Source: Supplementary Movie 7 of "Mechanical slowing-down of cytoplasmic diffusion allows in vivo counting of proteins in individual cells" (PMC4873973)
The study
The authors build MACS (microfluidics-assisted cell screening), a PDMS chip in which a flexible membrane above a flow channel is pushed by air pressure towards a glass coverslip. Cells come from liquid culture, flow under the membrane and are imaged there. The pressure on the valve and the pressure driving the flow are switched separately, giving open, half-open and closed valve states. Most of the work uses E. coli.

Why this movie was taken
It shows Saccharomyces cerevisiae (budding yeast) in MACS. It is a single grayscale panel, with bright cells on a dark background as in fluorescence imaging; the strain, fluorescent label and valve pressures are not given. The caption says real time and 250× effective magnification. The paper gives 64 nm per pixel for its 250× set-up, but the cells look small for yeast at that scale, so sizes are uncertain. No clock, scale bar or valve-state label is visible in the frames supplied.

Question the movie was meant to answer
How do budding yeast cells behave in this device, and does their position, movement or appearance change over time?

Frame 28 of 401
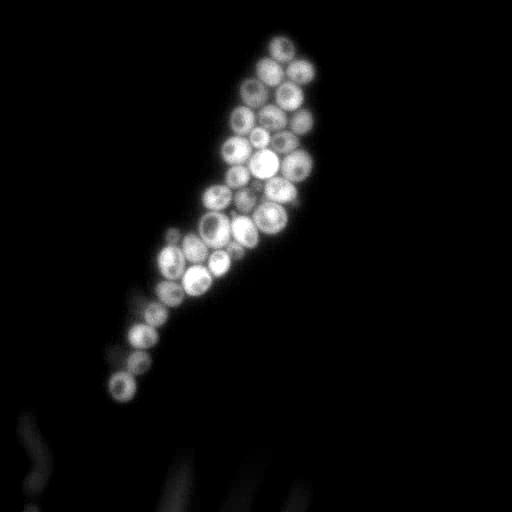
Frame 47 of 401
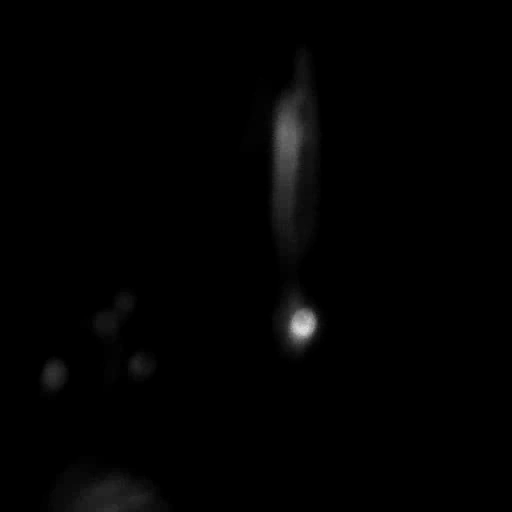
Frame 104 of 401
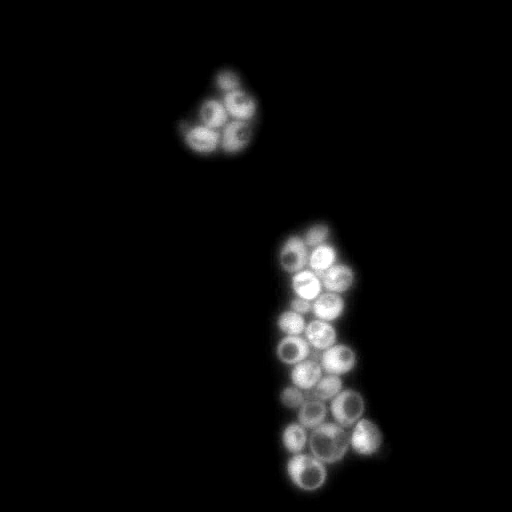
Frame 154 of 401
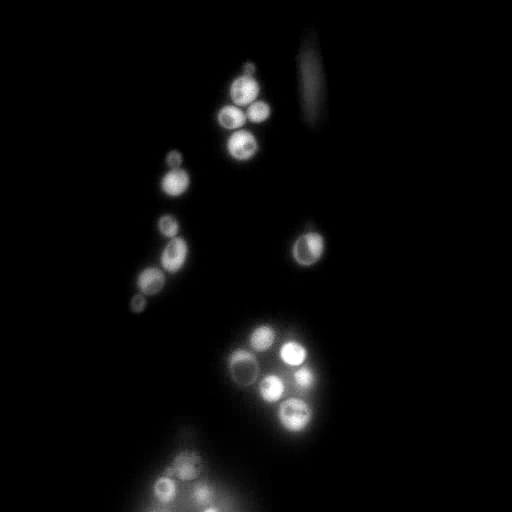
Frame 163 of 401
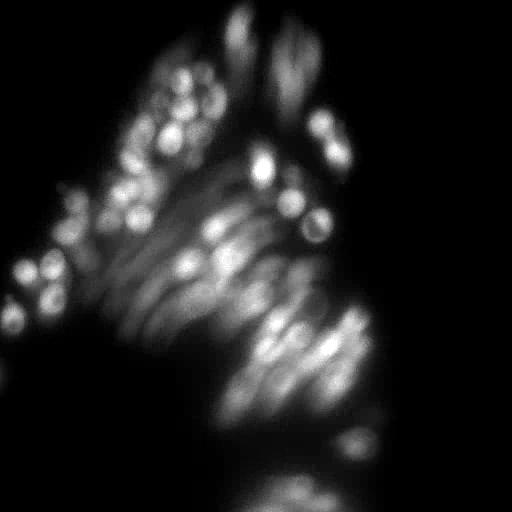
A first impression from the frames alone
Closing the valve gathers yeast into compact rafts instead of spreading them outward. Seen: loosely spaced cells and lobes draw together into dense rafts with smooth outlines, usually long in the channel direction. The crowd at frame 163 covers much of the field, but by frame 171 about forty cells touch in one narrow raft with one lone cell outside. Groups further apart stay separate, such as the five-cell group at frame 104. Established knowledge: liquid squeezed from a closing gap should flow outward, so simple squeezing does not obviously predict gathering. Inference: the elastic membrane may drape over cells like a tent, so that sharing one tent pulls neighbours together. Cell stickiness, a touchdown pattern that leaves a central pocket, or converging flow could also do it.

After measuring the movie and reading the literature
Trapped yeast gather into tight rafts
In all six apparent closures of the rubber valve in one movie, budding yeast that stayed in view ended in tight one-layer rafts, and one lone cell snapped into a raft, but whether the membrane pulls cells together was not tested.

What is not known comes first. No pressure record, bead control, gap-height map or stiffness series exists here, so the cause is untested. What is seen is one movie of budding yeast sliding under a rubber membrane, with six apparent closures. In six of six the cells remaining in view end in tight one-layer rafts. In three of the six, the same cells are clearly there before and after: the outline shrinks by 35-60% while total fluorescence changes by -2% to +6%, and single cells can be recognised through two collapses. In two of two quiet half-open intervals loose cells stay loose.

The first reader's 'lone cell outside' in fact joins the raft two frames later. It slows as flow dies, then speeds up and closes the last 46 pixels in one frame while the raft moves little. A second lone cell creeps into contact in another closure. These two are suggestive of a pull, but only one is a clean snap.

Other results speak against a simple pull. A five-cell group ends further from its neighbour than it began, about 65 to 95 pixels. In two closures a lower group 40-52 pixels away is swept off. One small group did not become more compact. Approach rates are noisy and sometimes negative. Flow clearly moves cells too, so I no longer claim a capture range.

The favoured account, at about even odds, is that cells prop up water pockets that shrink and sometimes merge as water drains. The paper draws such pockets and mentions brief redistribution when flow stops, but does not, in what I read, describe cells moving inward. Drainage flow alone is the main rival.

In the fission yeast movie, groups go on joining after the stop in five of five closures at two thresholds and four of five at a third. E. coli gave a mixed answer: one of three closures showed fewer separate pieces, the other two little change. That movie is slowed, so it is neither a clean repeat nor a clean negative control.

The nearest work opened is on liquid pockets merging under graphene. What is left as new is the same kind of gathering in cells under a valve, as an observation. Figs 2-4 and most supplementary pages were not opened; their captions and a keyword search point to E. coli only. Practically, the device can create contacts between cells, so contact or clustering measured in it should not be read as biology without a bead control.

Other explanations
1. Drainage or residual flow, about 30% as the whole cause. For: the fastest gathering (88-91, 167-169) goes with downstream motion; groups are swept apart in closures four and five; the paper reports liquid displacement at closure. Against: the lone cell slows with the flow and then speeds up into a raft that moves little.

2. Edge-first touchdown leaving one central pocket, about 10%. For: usually one main raft. Against: two separate groups persist in 2 of 6 closures.

3. Stickiness, about 5% as main cause. For: cells end in contact. Against: channels passivated with BSA; motion starts before contact; loose cells do not clump in 2 of 2 quiet intervals. Sticky-mutant control not available.

4. Selection (rafts are what stayed after others left), under 5% as the whole cause. Against: intensity kept in 3 closures and cells recognised in checks. For a contribution: cells do leave in closures one, two, four, five and six.

5. Dropped frame making the snap, under 5%: other cells change little from 172 to 173. Frame timing could not be checked independently.

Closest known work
PMC8379234 (opened in passages), nearest in mechanism: nanopockets of liquid under graphene attract, move suddenly towards a neighbour and merge through sheet elasticity and capillarity. Same: liquid pockets under an elastic sheet, sudden merging. Different: nanometre scale, adhesive sheet, no cells, no valve.

PMC4873973 (source, opened): same movie; gives water pockets and redistribution, not the direction of motion or the rafts.

PMC4689476 (opened in passages): model of fluid-driven clustering and coalescence in the immune synapse. Same: flexible membrane, draining thin fluid. Different: receptor binding, model.

PMC12830445 (abstract only): fluid dimples trapped in soft impact; bears on rival 2.

Left as new: the observation that cells under a pressed valve membrane gather inward when flow stops. The mechanism is not established. Searches found no report of it in yeast or beads, within open-access titles and abstracts only.

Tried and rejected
- Capture range of a few cell widths: withdrawn. Groups separated from about 40-65 px.
- Effect growing with cell size: withdrawn. In E. coli component counts fell in the first closure (21 to 12, 32 to 25, 36 to 30 at thresholds 25, 50, 80) and were about flat in the others (12 to 14, 17 to 16, 20 to 19; 18 to 16, 21 to 22, 23 to 25); mean approach was 0.01-0.07 px per displayed frame in all bins. Slowed movie, every second frame kept, different scale.
- S. pombe component counts at threshold 80 were flat in one closure (9 to 9), and counts can also fall when cells brighten or leave.
- Approach rate against gap: noisy, one S. pombe bin negative, one yeast bin negative within error; no force law claimed.
- Automatic cell segmentation: merged and over-split cells, so only masks, hulls and cells recognised by eye were used.
- High-gain map of pockets: only halos, no pocket edge.
- Lone cell of frame 171 staying outside: false, it joins at 173.

